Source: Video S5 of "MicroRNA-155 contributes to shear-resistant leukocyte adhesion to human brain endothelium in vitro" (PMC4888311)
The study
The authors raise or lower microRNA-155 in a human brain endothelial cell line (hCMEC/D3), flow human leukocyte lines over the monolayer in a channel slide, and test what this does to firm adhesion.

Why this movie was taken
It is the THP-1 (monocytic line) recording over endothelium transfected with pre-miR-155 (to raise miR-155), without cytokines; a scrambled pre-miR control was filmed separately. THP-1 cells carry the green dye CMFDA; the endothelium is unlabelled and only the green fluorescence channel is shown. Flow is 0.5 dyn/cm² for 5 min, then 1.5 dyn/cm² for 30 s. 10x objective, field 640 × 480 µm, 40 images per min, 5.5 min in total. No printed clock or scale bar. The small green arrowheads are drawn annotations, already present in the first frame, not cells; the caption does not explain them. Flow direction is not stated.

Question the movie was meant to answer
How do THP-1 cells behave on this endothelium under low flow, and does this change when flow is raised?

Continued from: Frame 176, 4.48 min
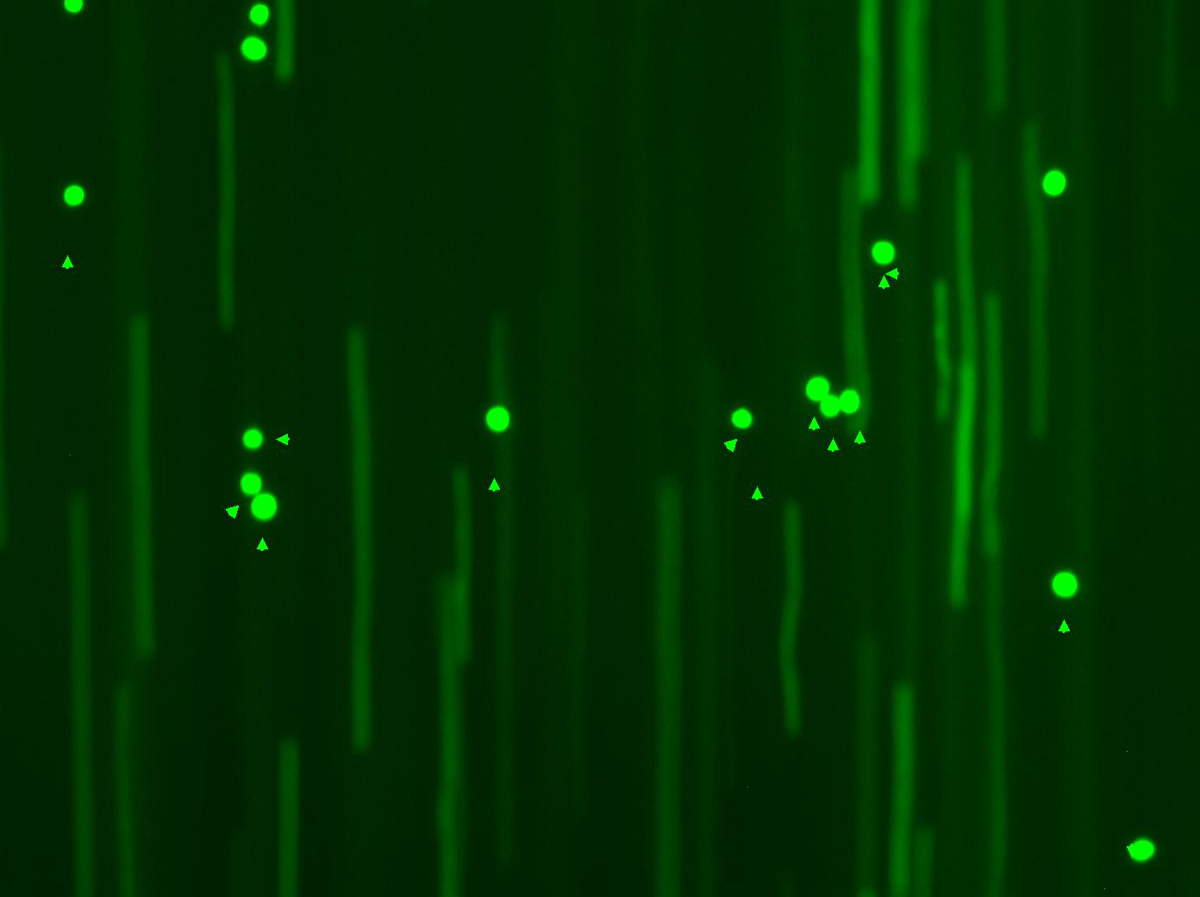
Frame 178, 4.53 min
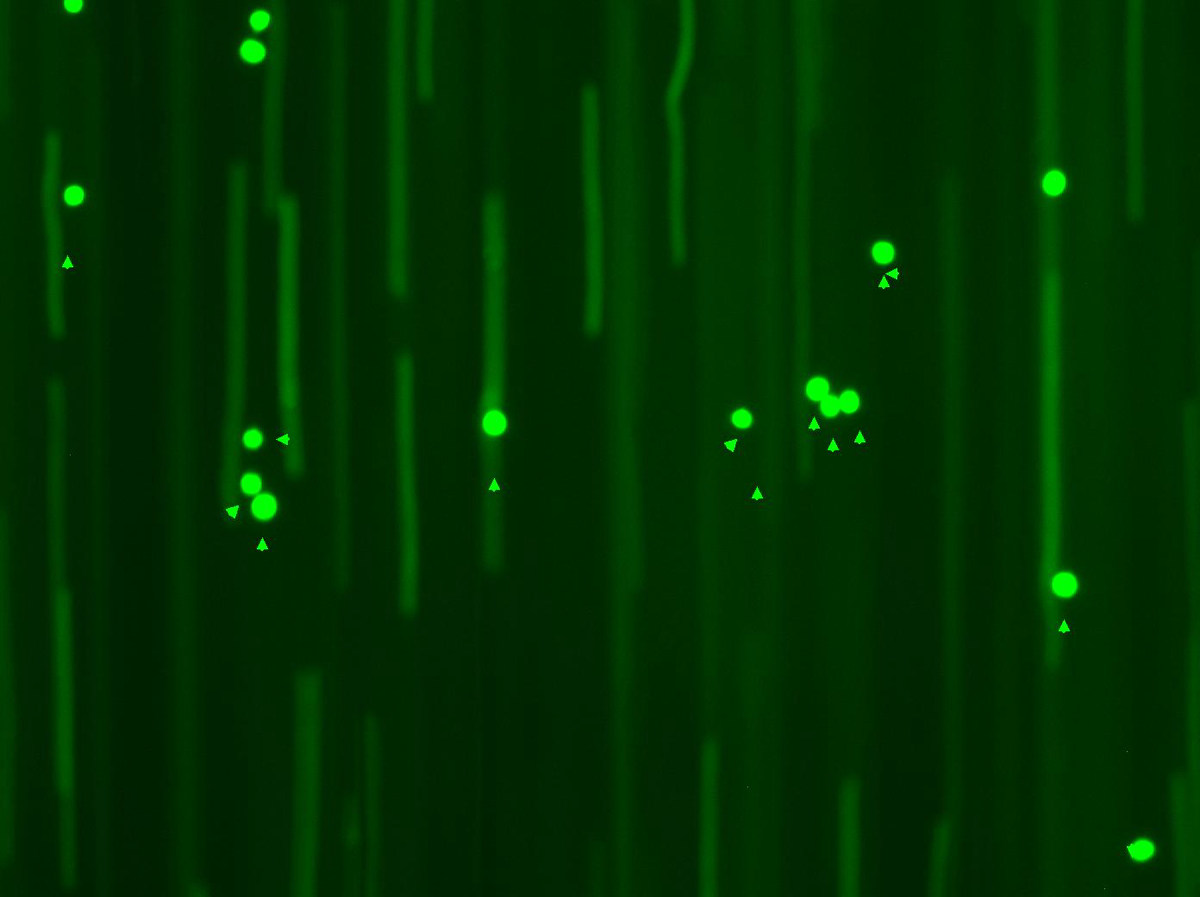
The miR-155-raised endothelium keeps all sixteen bound THP-1 cells but adds none, so firm adhesion persists while new contacts still fail. One cell appears compact on an empty patch at 4.50 min and is gone 1.5 s later. A roughly 120 µm streak had run down the same lane at 4.48 min, so this was probably a fast cell braked abruptly by a few bonds that broke before more could form.

Most bound cells, including the trio, do not measurably move. Near the upstream edge, the recent arrival slips another 3 µm toward its neighbour, which itself creeps about 2 µm, so their bonds are probably still turning over. A third cell, probably the former roller, holds until 4.50 min, then shifts 2–3 µm as another cell's streak crosses its lane. A bump or a local change in flow may have nudged it, but its own slow creep would look similar.

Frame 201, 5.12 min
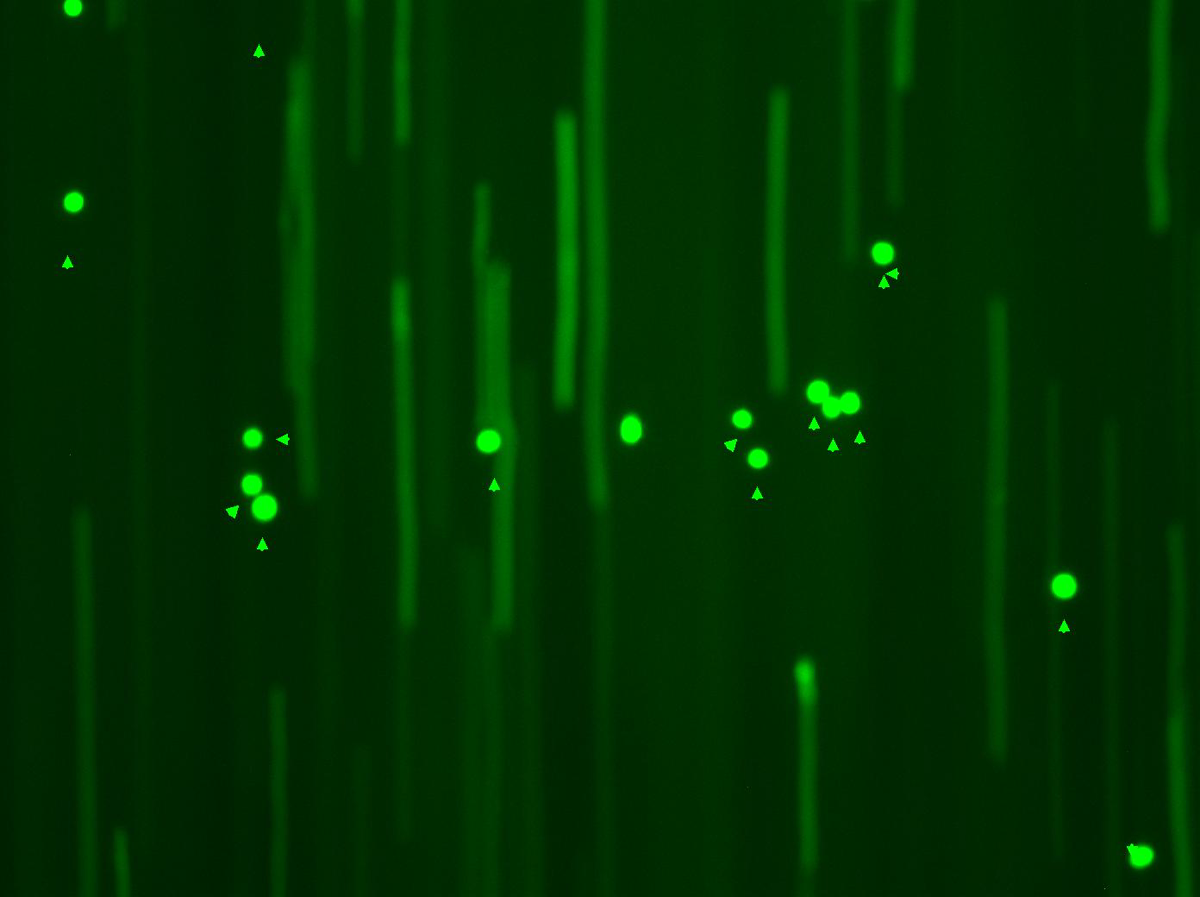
The miR-155-raised endothelium now loses held THP-1 cells for the first time: three of sixteen go, two arrive, leaving fifteen. An isolated cell lets go between 4.86 and 4.89 min and is probably the streak then seen downstream in its lane. The pair near the upstream edge, still creeping, is joined from 4.91 min by one or two newcomers, which are gone by 4.96 min; the pair then slides about 10 µm by 4.99 min and has gone by 5.01 min.

Flow probably became unsteady just then. At 4.99 min, and faintly at 4.89 min, cells passing across the whole field leave beaded streaks, as if they sped up and slowed together, perhaps through a pump disturbance; flickering illumination could also make beads. Such jolts, with drag or knocks from the newcomers, may have broken bonds that were still immature. Near-focus streaks keep a median length of about 140 µm before and after, so the planned rise in shear is not established here.

Most others, including the trio, creep 0–4 µm. The former roller slows, covering about 6 then 3 µm in successive halves, as if bonds still accumulate. Two compact cells appear by 5.12 min, one beside a long-empty arrowhead, both untested.

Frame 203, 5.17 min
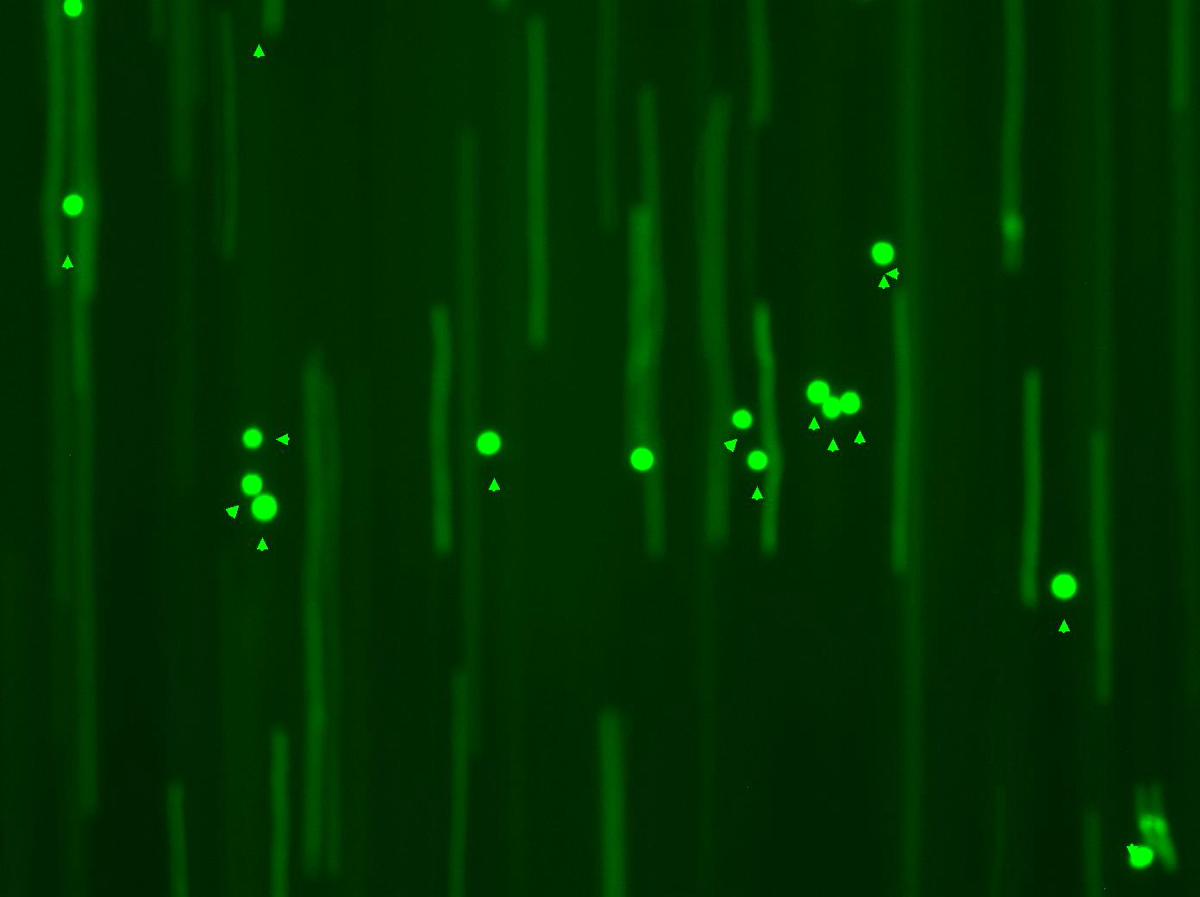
The miR-155-raised endothelium keeps all fifteen bound THP-1 cells for these 3 s, though one holds only by slipping. The cell without an arrowhead, probably a recent arrival, travels about 10 then 6 µm downstream, roughly 5 µm/s, still far slower than free cells. It was elongated along the flow at first and is round afterwards, so that shape was probably motion smear. Its second step also shifts about 5 µm sideways as other cells pass close by, so a bump may have nudged it while bonds turned over.

The cell at the downstream edge, held for about a minute and a half, stays fixed. Just upstream of it, one or two cells have now slowed, with bright spots within short streaks that bend and run on past it. The bound cell probably obstructed them, but capture is unproven.

The other cells move no more than about 2 µm. Several near-focus streaks remain about 125–175 µm long, so a threefold rise in flow is still not evident, despite the nominal step at 5 min.

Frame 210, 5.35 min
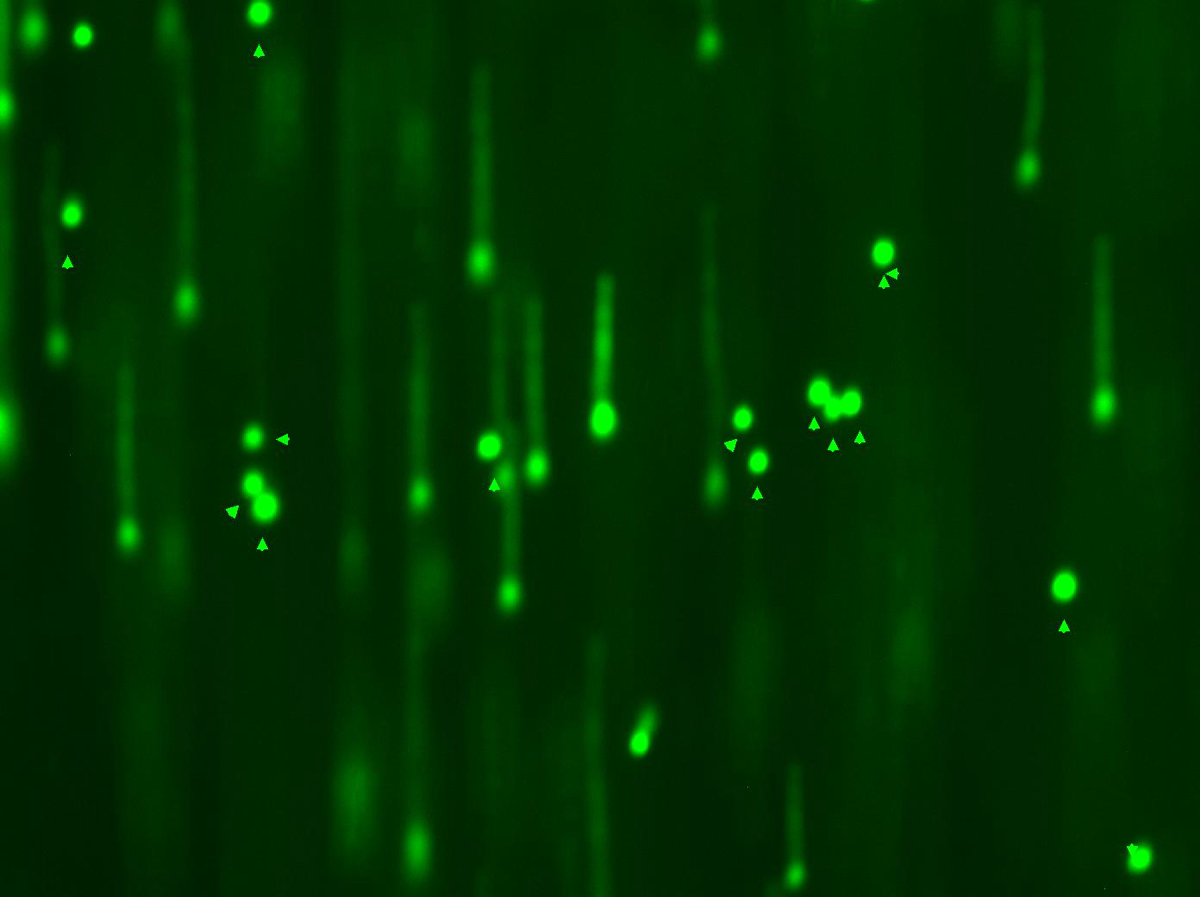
The flow over the endothelium probably halts abruptly at 5.35 min, perhaps while the pump switches to the higher setting. Nearly every free THP-1 cell, near the wall or deeper, ends its streak in a bright downstream spot during the same exposure. Bonds would brake cells individually, so these are not captures. The losses near 5 min came before this halt, around the briefer unsteadiness at 4.99 min, and streak lengths give no sign that mean flow had risen by then.

Before the halt, the slipping cell's bonds were probably failing faster than they re-formed. It speeds up from about 3 µm/s to 30 µm/s, still slower than free cells, covering about 150 µm in all. The one at the upstream edge starts creeping after 5.27 min, moving about 15 µm, and its downstream neighbour moves about 4 µm.

A newcomer, bound by 5.22 min beside a long-empty arrowhead, shifts about 3 µm and holds. Most others, including the trio, stay put; their slight common elongation at 5.35 min probably reflects a jolt. Higher-shear resistance remains untested.

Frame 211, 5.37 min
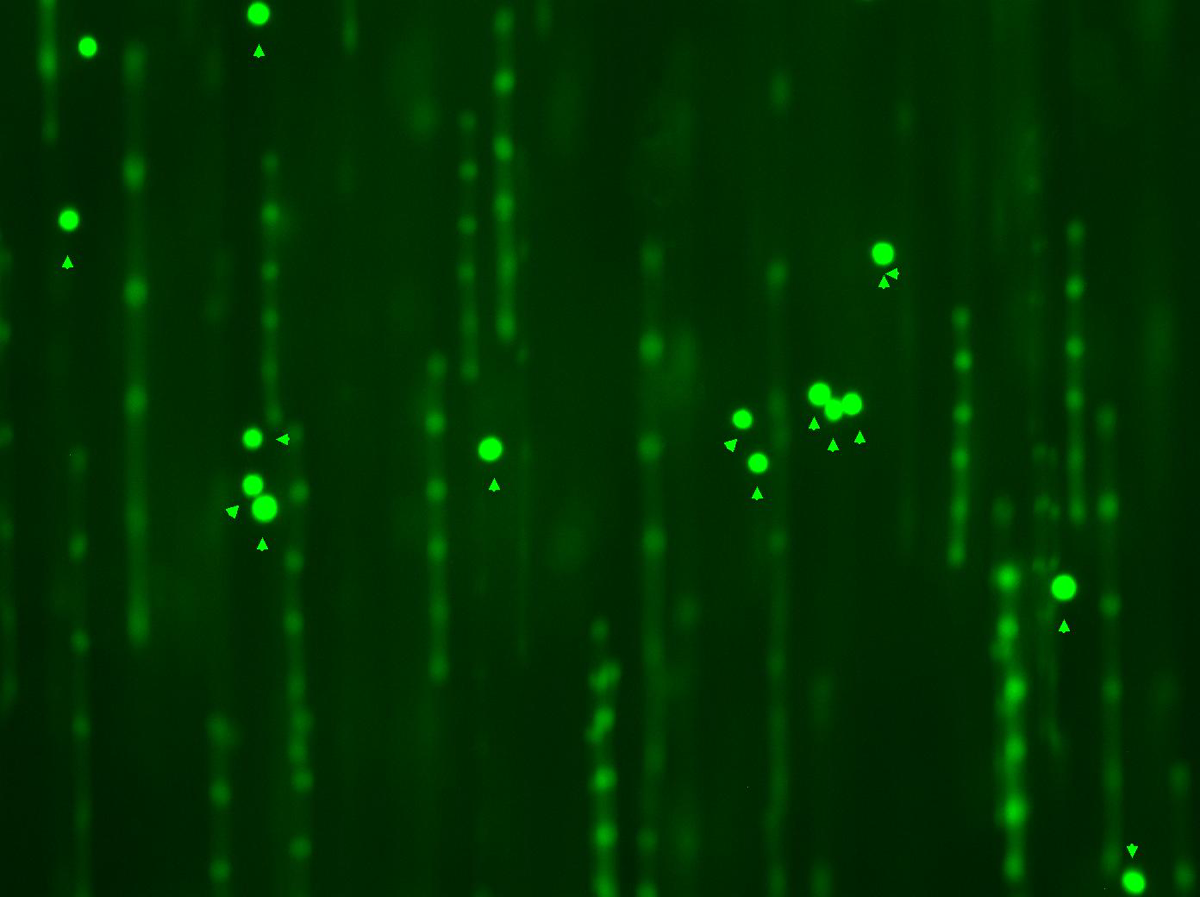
The flow over the endothelium has restarted but now probably comes in rapid pulses. Free THP-1 cells leave chains of five or six bright beads joined by fainter tails, as if each cell slowed and sped up several times within one exposure. Beads lie about 25–30 µm apart in many near-focus cells and about 60 µm apart in some blurred, faster ones, so the whole fluid column is pulsing; bonds would brake cells individually. Flickering illumination could also make beads. The halt at 5.35 min was therefore probably the start of this pulsing, perhaps from the pump changing setting.

Most bound cells, including the trio, stay within about 2 µm and look round again, which supports the jolt. Two near the upstream edge creep about 7 and 4 µm, and the one at the downstream edge, if the same cell, slips about 13 µm. The former slipper is gone, probably swept away. Many near-focus streaks are still only about 130–170 µm long, so resistance to sustained higher shear remains unproven.

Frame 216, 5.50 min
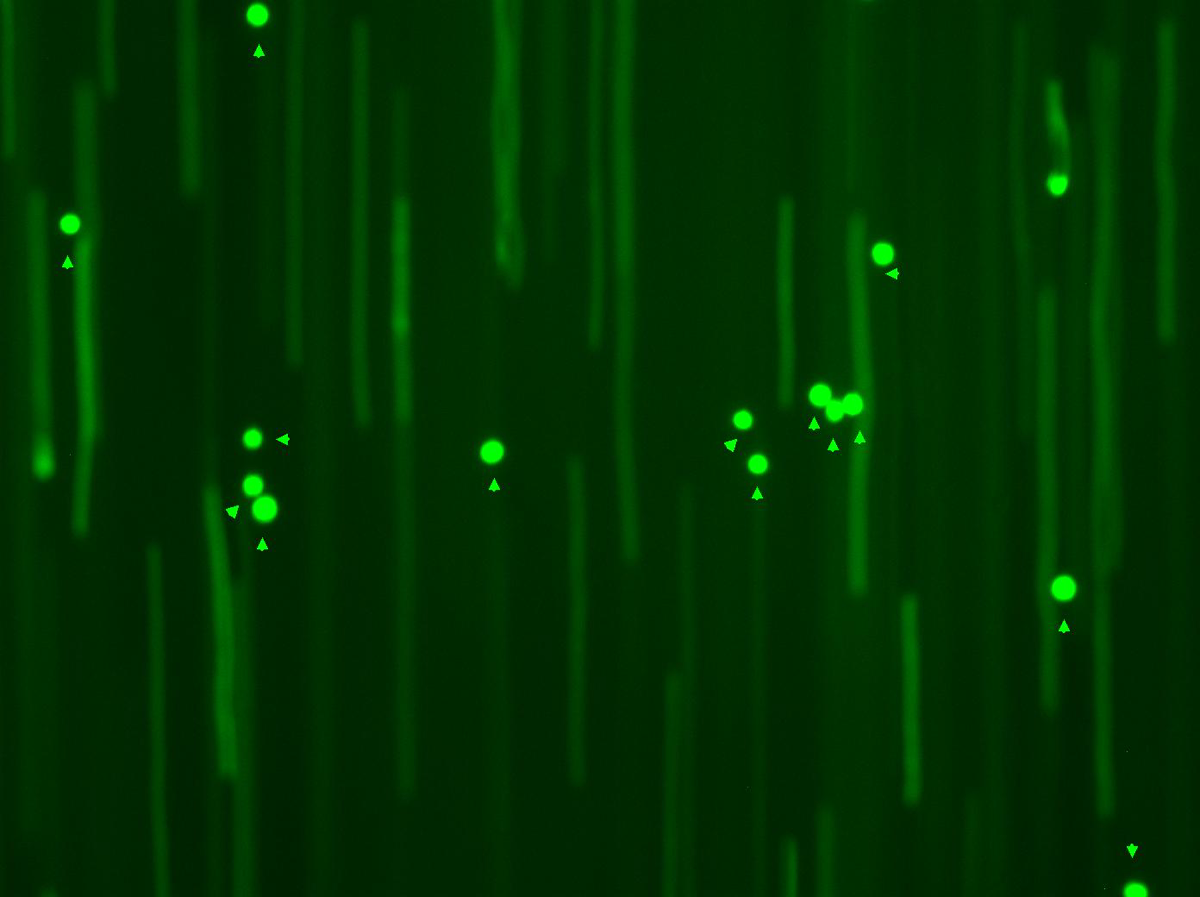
The miR-155-raised endothelium ends with fourteen of its fifteen bound THP-1 cells, so most bonds survive the disturbed flow. The loss is the cell creeping near the upstream edge: it shifts about 2 µm, shows a faint downstream smear at 5.40 min and is gone 1.5 s later, as its bonds probably failed faster than they re-formed. The cell at the downstream edge slides about 6 µm, partly out of view, and another creeps 2–3 µm. The rest, including the trio, move about 1 µm or less and stay round, without visible spreading.

Capture still starts with fragile tethers. A cell at the upstream edge slips about 8 µm and leaves. At 5.47 min another lets go within one exposure, yet 1.5 s later a cell brakes in that lane, its hold untested.

Pulsing stopped by 5.40 min, but near-focus streaks mostly span about 110–230 µm, not clearly tripled. Firm adhesion at low shear is therefore shown; resistance to 1.5 dyn/cm² and miR-155's contribution are not, without independent flow data and the control.

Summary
THP-1 cells must reach slow fluid near the brain endothelium, form reversible bonds, then add bonds faster than flow breaks them. Single cells streak past from 0.43 min and the main suspension arrives after 1.1 min. Near-wall streaks became frequent by 2.28 min; a cell paused briefly at 2.56 min, and the first lasting capture came at 2.71 min. Bound cells reached five at 3.25 min, about eleven by 4.20 min (one cut by the edge) and sixteen at 4.48 min. Many contacts lasted only seconds. One cell rolled or slid at about 7 µm/s (4.20–4.30 min), then nearly stopped, whereas free cells near the wall exceeded 110 µm/s and probably moved at about 350 µm/s, since the shutter seems open for only about a quarter of each interval. Three held cells left between 4.86 and 5.01 min, when beaded streaks show that flow was probably unsteady. Flow probably halted at 5.35 min and pulsed at 5.37 min, perhaps as the pump changed setting. At 5.50 min fourteen cells remained held, all beside arrowheads, so these probably mark the cells counted as firmly adherent; another had just been braked. Integrins probably provided the firm hold, but no adhesion molecule was visible.

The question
The movie answers this partly. Low-flow behaviour is clear: most THP-1 cells pass, some tether briefly, roll or slip, and a minority hold firmly. Frames from 2.97 to 4.53 min show this; the first captured cell is still bound at 5.50 min.

The response to higher flow is not shown. Most bound cells survive the disturbance at 5.35–5.37 min and the final seconds, with only creeping or slipping cells lost. However, near-wall streaks keep a median length of about 140 µm to the end. Two other recordings of this study show a similar disturbance at about the same time, and a few seconds later their streaks lengthen to cross most of the field, as a real step should look. That lengthening is not reached here, so the higher shear probably had not taken effect by the last image.

The scrambled pre-miR control, also unstimulated, ends with five clearly held cells against fourteen here, with similar streak lengths and slightly more near-wall streaks per image. This fits more adhesion with raised miR-155, but it is one field per condition and needs replicates.

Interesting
1. Adhesion often strengthens over seconds: several cells slip progressively less before holding, while others accelerate and leave. This could reflect bond multiplication or integrin activation. I am fairly sure of the motion, unsure of the cause. Track cells at higher frame rate while blocking VLA-4 or LFA-1, or VCAM-1 or ICAM-1.

2. Captures often occur beside bound cells, as in the trio and the pair with a nearby third cell. Neighbours may slow or catch passing cells, or the endothelium may have adhesive patches, perhaps from uneven transfection. The clusters are clear, but few, and chance is possible; at 4.91–5.01 min crowding instead preceded loss of a pair. Compare spacing with random placement, map VCAM-1, ICAM-1 and transfection, and repeat with bead-sized obstacles.

3. Held cells stay round, without visible spreading or upstream crawling, some for over two minutes. They may be adherent but not polarized, perhaps for lack of chemokine signals. I am moderately sure: bright cytoplasmic dye can hide thin protrusions. Extend imaging with a membrane or actin label, with and without CCL2.

